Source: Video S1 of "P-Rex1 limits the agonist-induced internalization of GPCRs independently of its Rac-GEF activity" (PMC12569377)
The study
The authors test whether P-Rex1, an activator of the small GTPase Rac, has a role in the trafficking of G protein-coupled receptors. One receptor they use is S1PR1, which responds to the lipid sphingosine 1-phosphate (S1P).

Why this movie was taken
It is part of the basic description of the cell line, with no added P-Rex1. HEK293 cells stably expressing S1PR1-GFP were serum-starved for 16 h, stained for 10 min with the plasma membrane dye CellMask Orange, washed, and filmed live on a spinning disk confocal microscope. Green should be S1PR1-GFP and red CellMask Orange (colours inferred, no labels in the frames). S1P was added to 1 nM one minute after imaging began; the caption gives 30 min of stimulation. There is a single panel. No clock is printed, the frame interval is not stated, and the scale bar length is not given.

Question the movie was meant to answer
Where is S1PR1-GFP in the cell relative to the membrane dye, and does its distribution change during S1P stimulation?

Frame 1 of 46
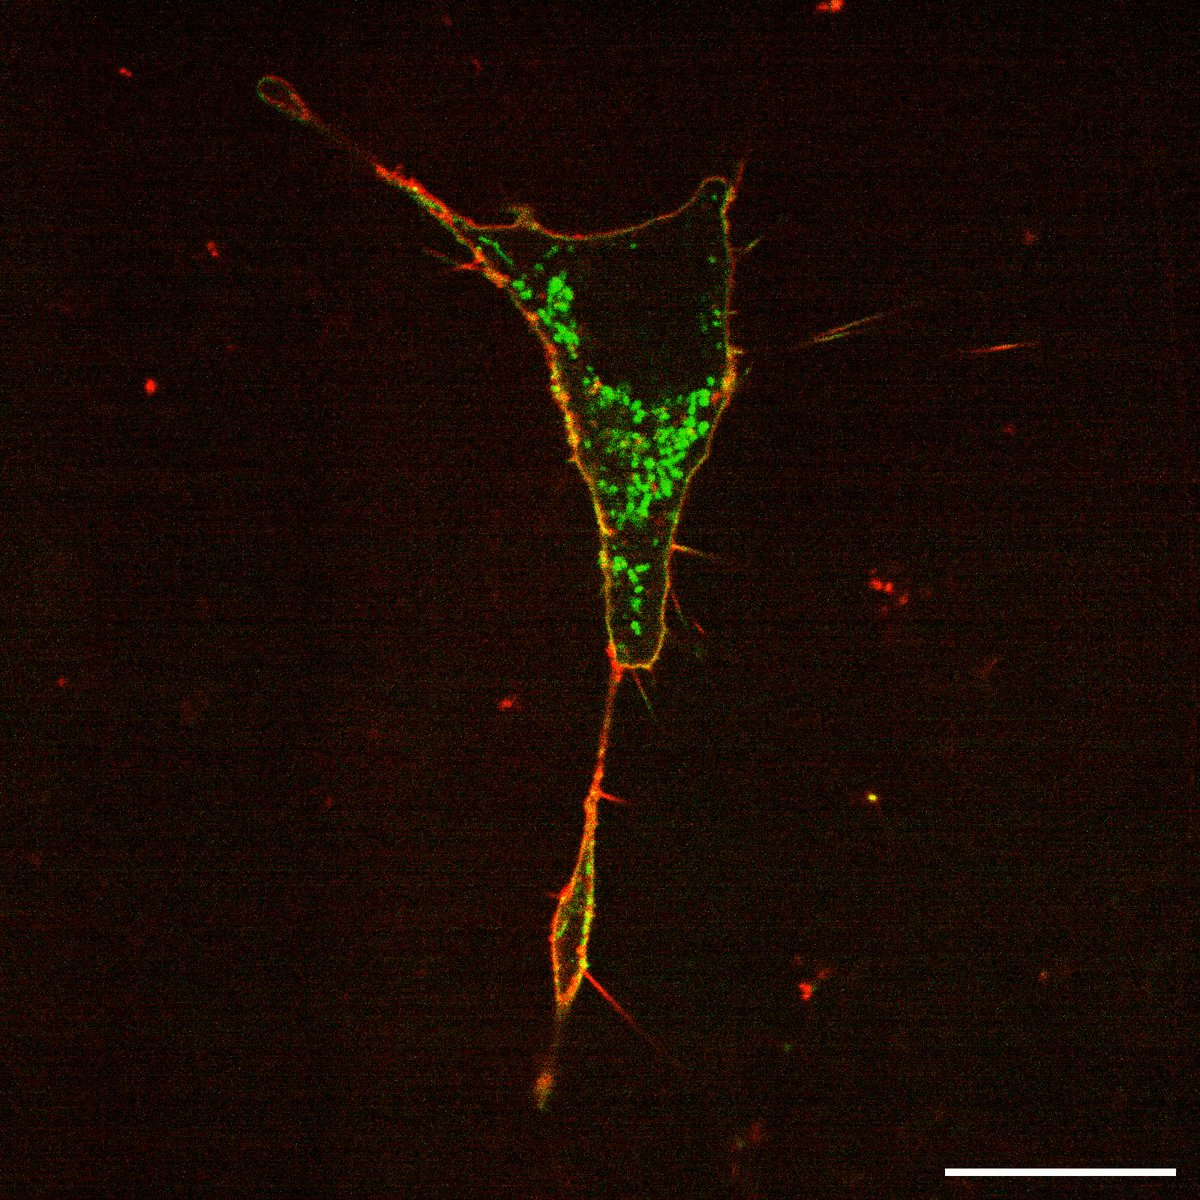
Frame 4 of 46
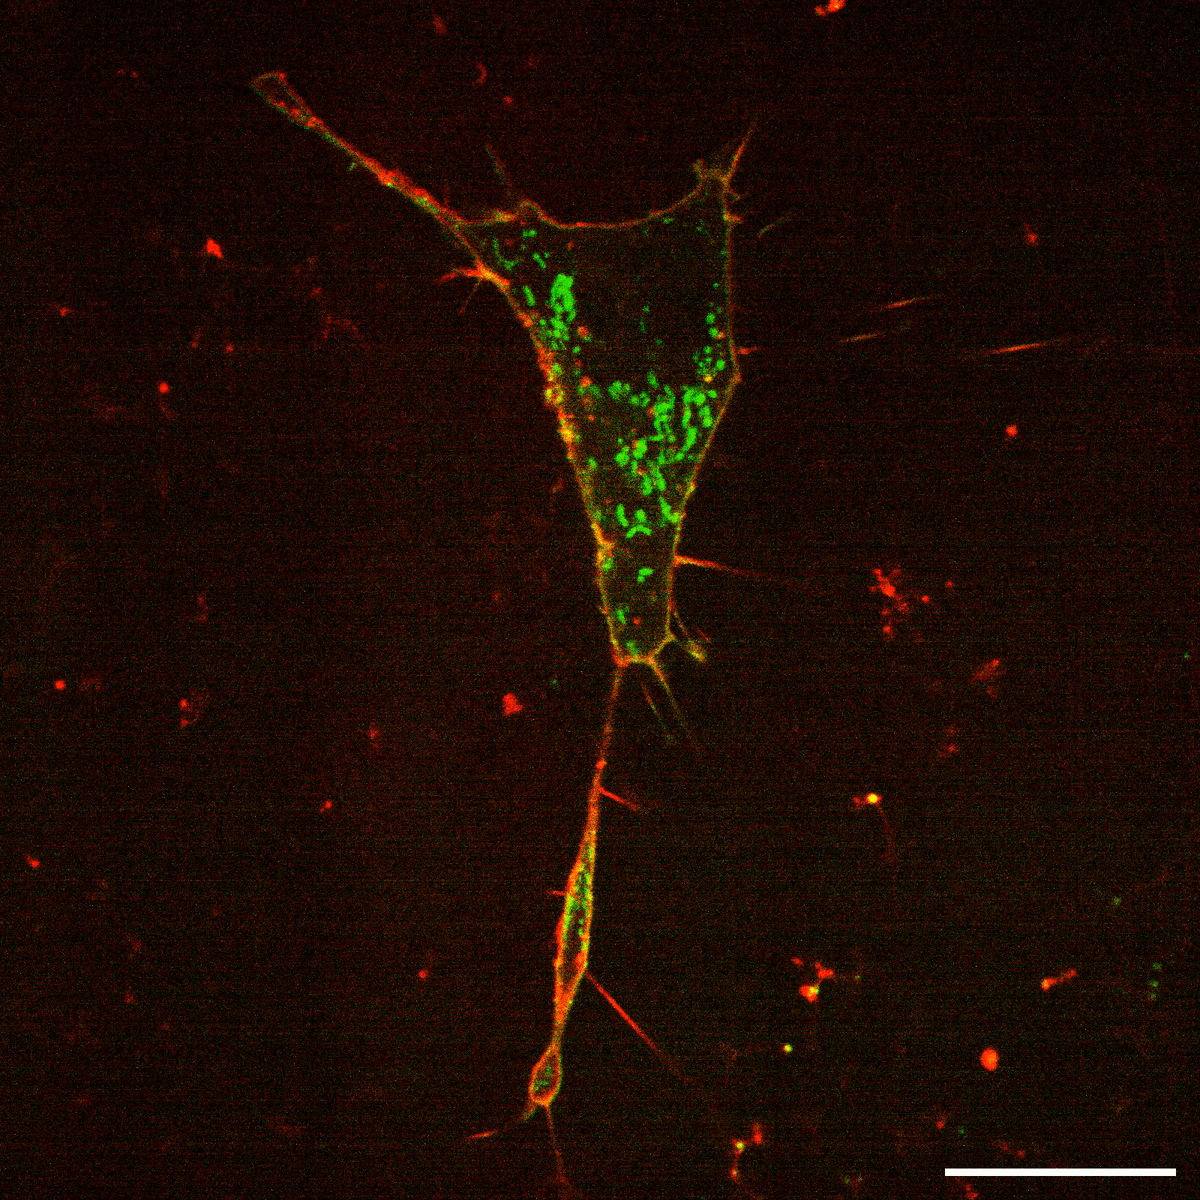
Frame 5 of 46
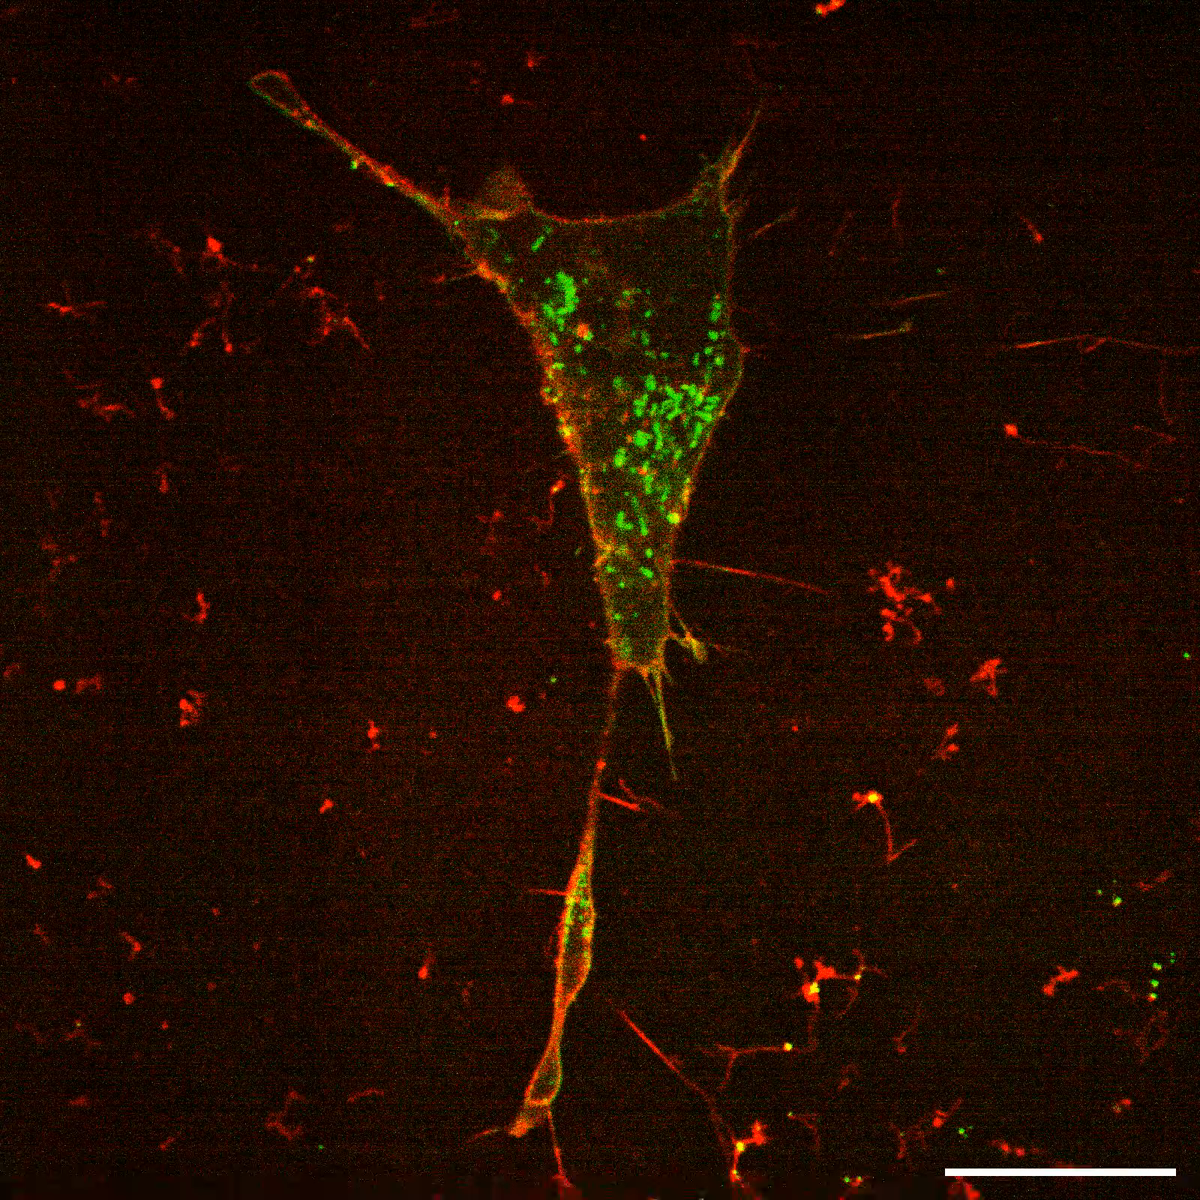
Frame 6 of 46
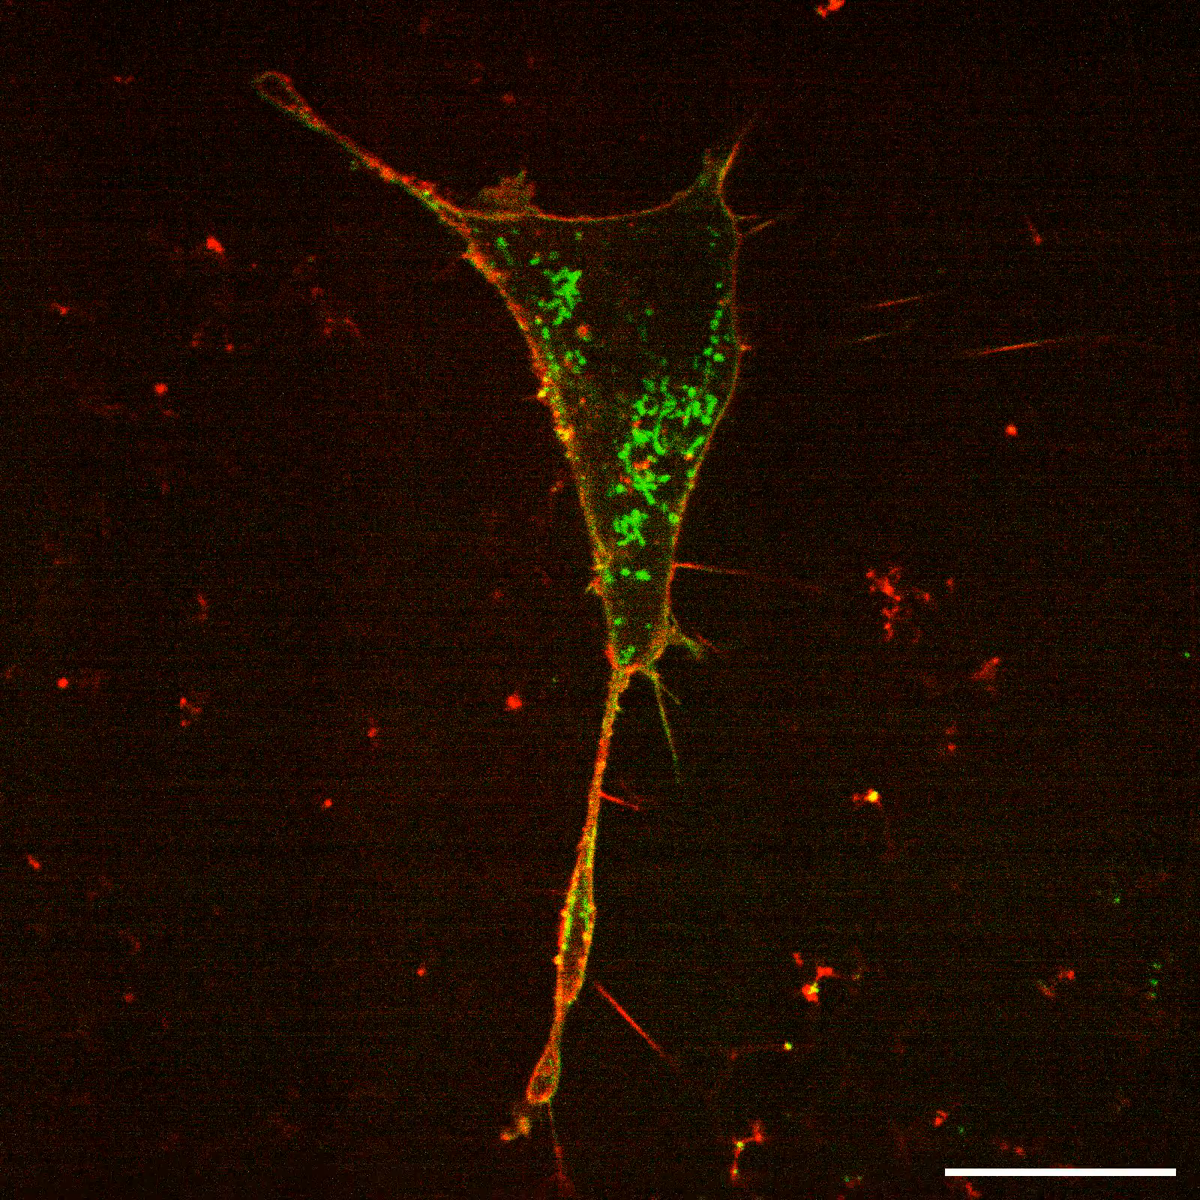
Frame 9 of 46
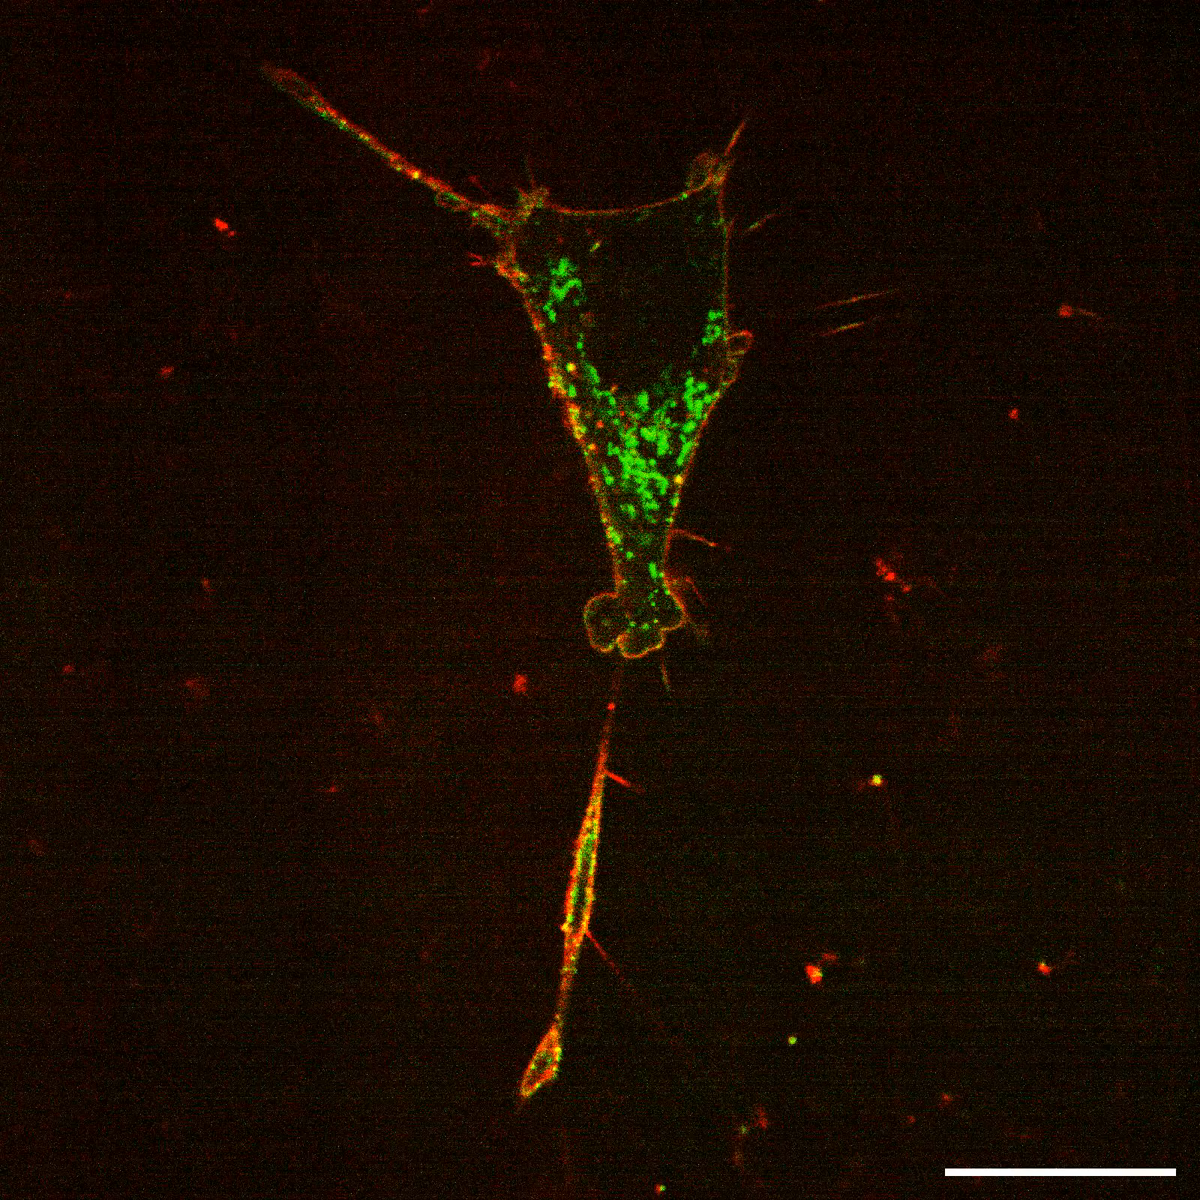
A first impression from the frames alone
The old receptor store changes from round bodies to long tubules without mixing with newly endocytosed membrane. Seen: the store is mostly crowded round bodies in frame 1, short rods by frames 4 to 6, separate worm-like bodies by frames 16 to 21, and long winding strands by frames 35 to 41; the long strand breaks up by frame 46. Most of it excludes CellMask throughout, although dual-labelled endosomes crowd against it from about frame 13. Established: recycling endosomes and lysosomes can tubulate, and mitochondria have similar shapes. Inference: one compartment is gradually reshaped while staying apart from the uptake pathway. The change starts before the probable S1P addition, so light, dye or starvation may drive it. If the rods are mitochondria (mistargeted fusion protein or autofluorescence), counting them as vesicular receptor would mislead.

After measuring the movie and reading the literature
Green cell structures thin; perhaps mitochondria
In the one receptor-labelled cell filmed, a crowd of thick green bodies that takes up almost no surface dye becomes thinner over roughly 20 minutes, and their shape suggests mitochondria rather than a store of receptor, although no test of their identity exists.

No marker, untransfected control or vehicle movie exists, so neither the identity of the green bodies nor the cause of their change is tested. Everything below rests on one cell in one movie.

The first reader saw round bodies become long tubules without mixing with newly endocytosed membrane. By eye, thick beans and short rods in frames 1-6 give way to thinner worms and then fine strands by 35-43. Measurement supports thinning: two segmentations fall with time (rho about -0.7), and for isolated bodies alone 10 of 12 late frames are thinner than all six early frames, 5 of 6 when focus is matched. Direct profiles show only a small change, and a few intermediate frames are still wide on very few bodies. A changing optical slice through a contracting cell remains possible.

Measurement does not support lengthening. Five measures show no rise, partly because the early bodies are crowded. Nor does it support a start before S1P: width has no trend in frames 1-6. Fig S2A stills, matched by eye, place addition at the black frames 7-8. S1P, fluid disturbance and the start of blebbing then coincide.

Separation from uptake is well supported here. Line-like bodies stay near a red/green excess of 0.2 while round spots rise from 0.14 to about 0.41 as endosomes take up dye. A small, steady red excess remains and may be bleed-through.

The bodies look most like mitochondria (about 60%, inferred): even, branching strands that neither load dye nor brighten as edge receptor falls. Bright structures cover 18-25% of this cell at the start but about 0.1% or less of pre-S1P cell area in the two other movies, and the mock confocal panels lack them. Those movies are widefield and undyed, so the contrast is not matched. Against this, the bodies are brighter than autofluorescence would usually be, and a receptor store remains possible (about 25%).

The source paper shows the structure in Fig S2A without describing it. The nearest opened paper, PMC11853634, reports imaging-induced mitochondrial reshaping of a different form; PMC3471854 warns that mitochondria can glow in GFP filters. What is new is little more than a caution: in this cell, the dye-positive spots are a safer measure of internalised receptor than total internal green. Interest is low.

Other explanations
(1) Receptor store (recycling endosome, TGN or lysosome) that is remodelled: about 25%. FOR: strong GFP-channel signal; S1P1-mCherry HEK cells have some baseline vesicles (PMC6294635); S2C shows a paroxetine + S1P cell with bright lumpy internal signal, so dense receptor structures can occur in this line after agonist. AGAINST: no dye gain over roughly 19 min; absent before S1P in mmc3/mmc4. Other identity (for example ER fragments or dye-independent autofluorescent bodies): about 15%. These identities are exclusive.
(2) Change of optical plane or cell rounding as cause of thinning, any identity: about 20% as the main cause. FOR: debris index varies, the nuclear shadow becomes crossed by strands, membrane width is a weak control. AGAINST: partial rho -0.60; 5 of 6 focus-matched late frames thinner. Equal debris means similar distance to glass, not the same slice of a cell that changes shape.
(3) Segmentation, dimming or crowding: about 10% for thinning. AGAINST it: isolated bodies also thin and dim/noise leaves ridge width 4.64 v 4.78 px (frame 1). It does block any length claim.
(4) Phototoxic driver: untested. PMC11853634 shows reversible light- and red-dye-induced reshaping, but as pearls in fission-deficient fibroblasts with mitochondrial dye.

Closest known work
Nearest opened: PMC11853634 (keyword passages). Same: mitochondria change shape reversibly under live imaging, including spinning disk. Differs: pearl-necklace form in Drp1-knockdown fibroblasts with red mitochondrial dyes, identity known.
PMC3471854 (opened): mitochondria glow in GFP filters and can mislead. Differs: Leishmania, no reshaping.
PMC6294635 (opened): S1P1-mCherry in HEK293, mostly at the surface with some vesicles, internalised by S1P. Differs: no rod or strand reshaping in the passages read.
Not opened, abstract openings only: PMC13336329 (mitochondrial hyperfusion under stress); PMC8113518 and PMC5179261 (endosome tubulation).
Left as new: only an unidentified dye-poor green structure that thins in one cell; if mitochondrial, a new example of a known behaviour.

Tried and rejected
Five length or line measures as tests of elongation: none rose. FWHM: weak, many profiles unresolved, 8 usable in frame 18. A check cell outline leaked into background; replaced in a check. Membrane width as focus control: too noisy to carry weight. Dye-selected red/green ratio is circular, and it drifts up (0.19 to 0.23, partial rho 0.76) against strict separation; replaced by shape-selected classes with spot control and null, where it is 0.18 to 0.21. A check crashed after two frames and was repeated as a check. Searches for mammalian green autofluorescence, CellMask with mitochondria and mitochondrial S1PR1 gave no direct precedent. The first draft's claims of unchanged membrane sharpness and a 70% mitochondrial identity were lowered.

